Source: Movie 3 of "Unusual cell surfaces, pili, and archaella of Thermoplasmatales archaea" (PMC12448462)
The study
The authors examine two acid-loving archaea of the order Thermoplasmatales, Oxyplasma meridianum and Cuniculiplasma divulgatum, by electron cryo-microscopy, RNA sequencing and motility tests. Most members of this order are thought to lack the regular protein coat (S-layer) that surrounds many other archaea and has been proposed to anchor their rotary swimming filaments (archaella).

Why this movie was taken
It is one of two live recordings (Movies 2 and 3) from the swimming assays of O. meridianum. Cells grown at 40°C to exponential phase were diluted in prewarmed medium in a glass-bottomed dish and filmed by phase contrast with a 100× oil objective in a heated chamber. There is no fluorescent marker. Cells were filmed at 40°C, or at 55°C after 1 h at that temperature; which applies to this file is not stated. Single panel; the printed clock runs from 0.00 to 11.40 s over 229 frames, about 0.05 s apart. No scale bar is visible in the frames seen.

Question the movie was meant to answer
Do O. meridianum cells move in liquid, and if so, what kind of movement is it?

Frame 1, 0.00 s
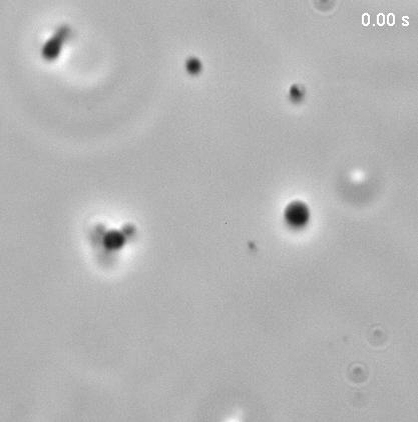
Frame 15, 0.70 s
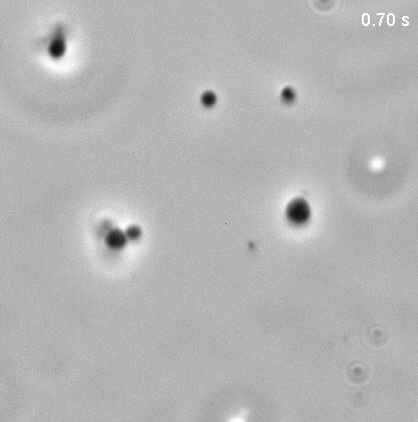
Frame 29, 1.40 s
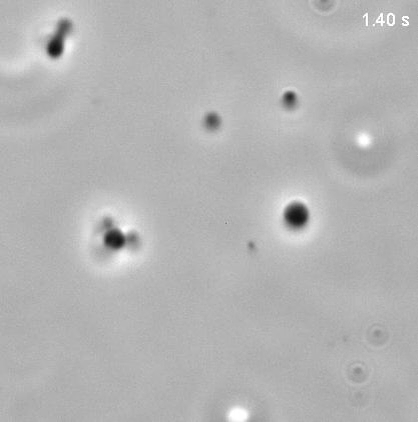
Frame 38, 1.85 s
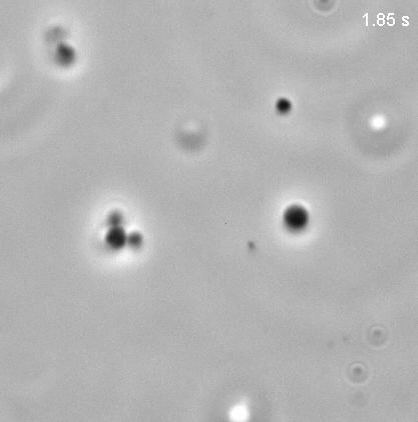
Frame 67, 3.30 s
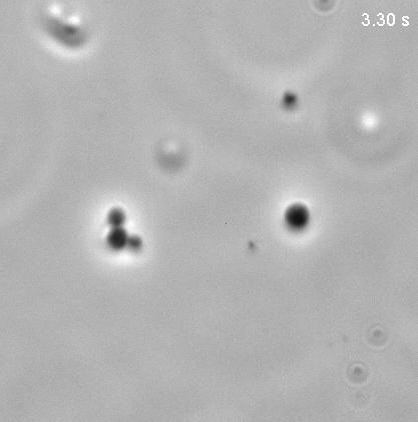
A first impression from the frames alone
Cluster swings quickly but its orientation stays bounded, as on a torsional leash. Seen: the side lobe swings by tens of degrees within fractions of a second (for example 4.20 to 4.25 s, and 6.35 to 6.50 s), yet throughout the movie it points to the same side of the cluster, within roughly 60 degrees. It returns to nearly the same angle at about 1.4, 3.9, 6.35, 7.45 and 11.4 s. Inference: free rotational diffusion with such steps should have accumulated a turn of about 100 degrees or more in 11 s, so a restoring constraint on angle is likely, not only on position. Attachment at several points, a flat contact or a torsionally stiff link would do this. One freely swivelling tether would not, and an active rotary motor on a tethered cell should give full turns. The notes explain the rocking as rotational diffusion and do not note that it never accumulates.

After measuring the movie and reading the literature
Stuck archaeal cluster rocks but never turns round
One clump of archaeal cells that stays in place rocks by tens of degrees within a fraction of a second but keeps coming back to roughly the same direction for 11 seconds, so something limits its turning as well as its drifting; what that is was not tested.

What is missing first: no killed, filament-sheared or passivated-glass control exists in this paper, so neither the cause of the rocking nor the kind of attachment can be tested. What can be measured is the angle.

The clump at left stays in place while other cells swim past. I followed two of its lobes in every frame. The right lobe moves about 6 degrees per frame, up to 20, yet over 11.4 s stays between -15 and +47 degrees with SD 12. Mean-square angular displacement rises to a shoulder near 120 square degrees by 0.2 s, creeps to about 420 at 2 s and then stops growing. A freely turning body with the same short-time rate would typically cover 146-168 degrees; staying within 65 has probability 0.001 or less at the fitted rates. A model with restoring torque fits the whole movie better than a random walk, though the first 3.4 s alone hardly distinguish them. The mean angle is equal in both halves within 2 degrees. So in 1 of 1 cluster the first reader was right.

The method detects turning: artificial rotations are recovered, and a drifting aggregate in the same movie turned 91 degrees in 3.25 s, against at most 49 for the cluster. Drift, common motion and lobe swaps are ruled out.

In Movie 2, 4 of 4 stationary clusters never turned round in 60 s and covered less angle than random walks with their own steps. But only the lower trimer clearly plateaus; the cell with a lobe keeps wandering, and the dimer swings widely (SD 22 degrees). These replace misplaced measurements in a check. Confinement therefore repeats, a fixed rest angle does not.

The likeliest reading is an elastic attachment that limits angle and slowly re-sets, as proposed for tethers on adhering bacteria (PMC5491521). The slightly shifting pivot fits that weakly. One twist-resisting filament remains possible: the stiffness, 64-100 pN nm per radian if thermal, is a few times below the bacterial hook value quoted in PMC9133114. A swivelling tether or a turning tethered cell is unlikely. Against purely thermal rocking, the steps show more back-and-forth than passive models give; free cells show some of it too, so active drive is left open.

The paper uses this movie only for directional swimming and does not analyse stationary clusters. What is new is an orientation measurement in an archaeal cluster; the physics is known.

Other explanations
1. Free swivelling with only position held: about 3%. Predicts a 146-168 deg range; P about 0.001 or less at the fitted D, 0.015 at D=300.
2. Single tethered cell turned by its archaellum: below 3%. No full turn in 1 of 1 cluster here or 4 of 4 in Movie 2. PMC6534597 shows rotating tethered Halobacterium cells.
3. Confined but partly driven by active archaella: about 30% (a variant of the best explanation). For: the lag-2 anticorrelation beyond passive nulls. Against: no spectral peak beats the null, and free cells show up to -0.32, so processing or shared effects may cause it. The test, killed or sheared cells, cannot be run.
4. One torsionally stiff filament: about 25%. The bacterial hook is 400 pN nm/rad as quoted in PMC9133114, a few times the value here, so stiffness does not exclude it.
5. Tracking, identity-swap or focus artefact: about 2%.
6. Stage vibration or flow: about 1%.

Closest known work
Nearest, opened: PMC5491521. Adhering cocci on glass: MSD first diffusive, levels off within 10 s but keeps creeping up; explained by multiple detaching and re-attaching tethers. Same: confinement with slow wander. Left as new: orientation rather than position, a larger amplitude, and an archaeal cluster.
PMC9133114 (opened): angle variance, equipartition and spectra give hook stiffness; same method, different object.
PMC6534597 (opened): rotating beads and tethered cells of Halobacterium; the unbounded, active case.
PMC11349054 (search result only): O. meridianum described as 1 um cocci, some with filaments.
Six searches found no report of angular confinement in adhering archaea.

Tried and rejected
My first report gave Movie 2 SDs of 5-12 deg from a check. Those windows were misplaced by the title-bar offset and the numbers are withdrawn; a check replaces them with windows confirmed on mean images. Corrected SDs: dimer 21.7, lower trimer 4.7, trimer with bump 3.7, large cell with lobe 12.6 deg. For the two stiffest, localisation noise may inflate the step size, so the random-walk test there is weak; angle spikes in the lower trimer near 32-35 s look like a passing cell.
The same offset spoiled the first neighbour-cell tracks and bud angle; redone in a check. The redone bud of the large neighbouring cell stays within 36-81 deg in frames 185-229, but the measure fails when the bud is hidden (dark phase), so it is not counted.
Active oscillation: not claimed. Speck drift tracking gave no values; the static rings may be in the optics, so neighbour correlations matter more.

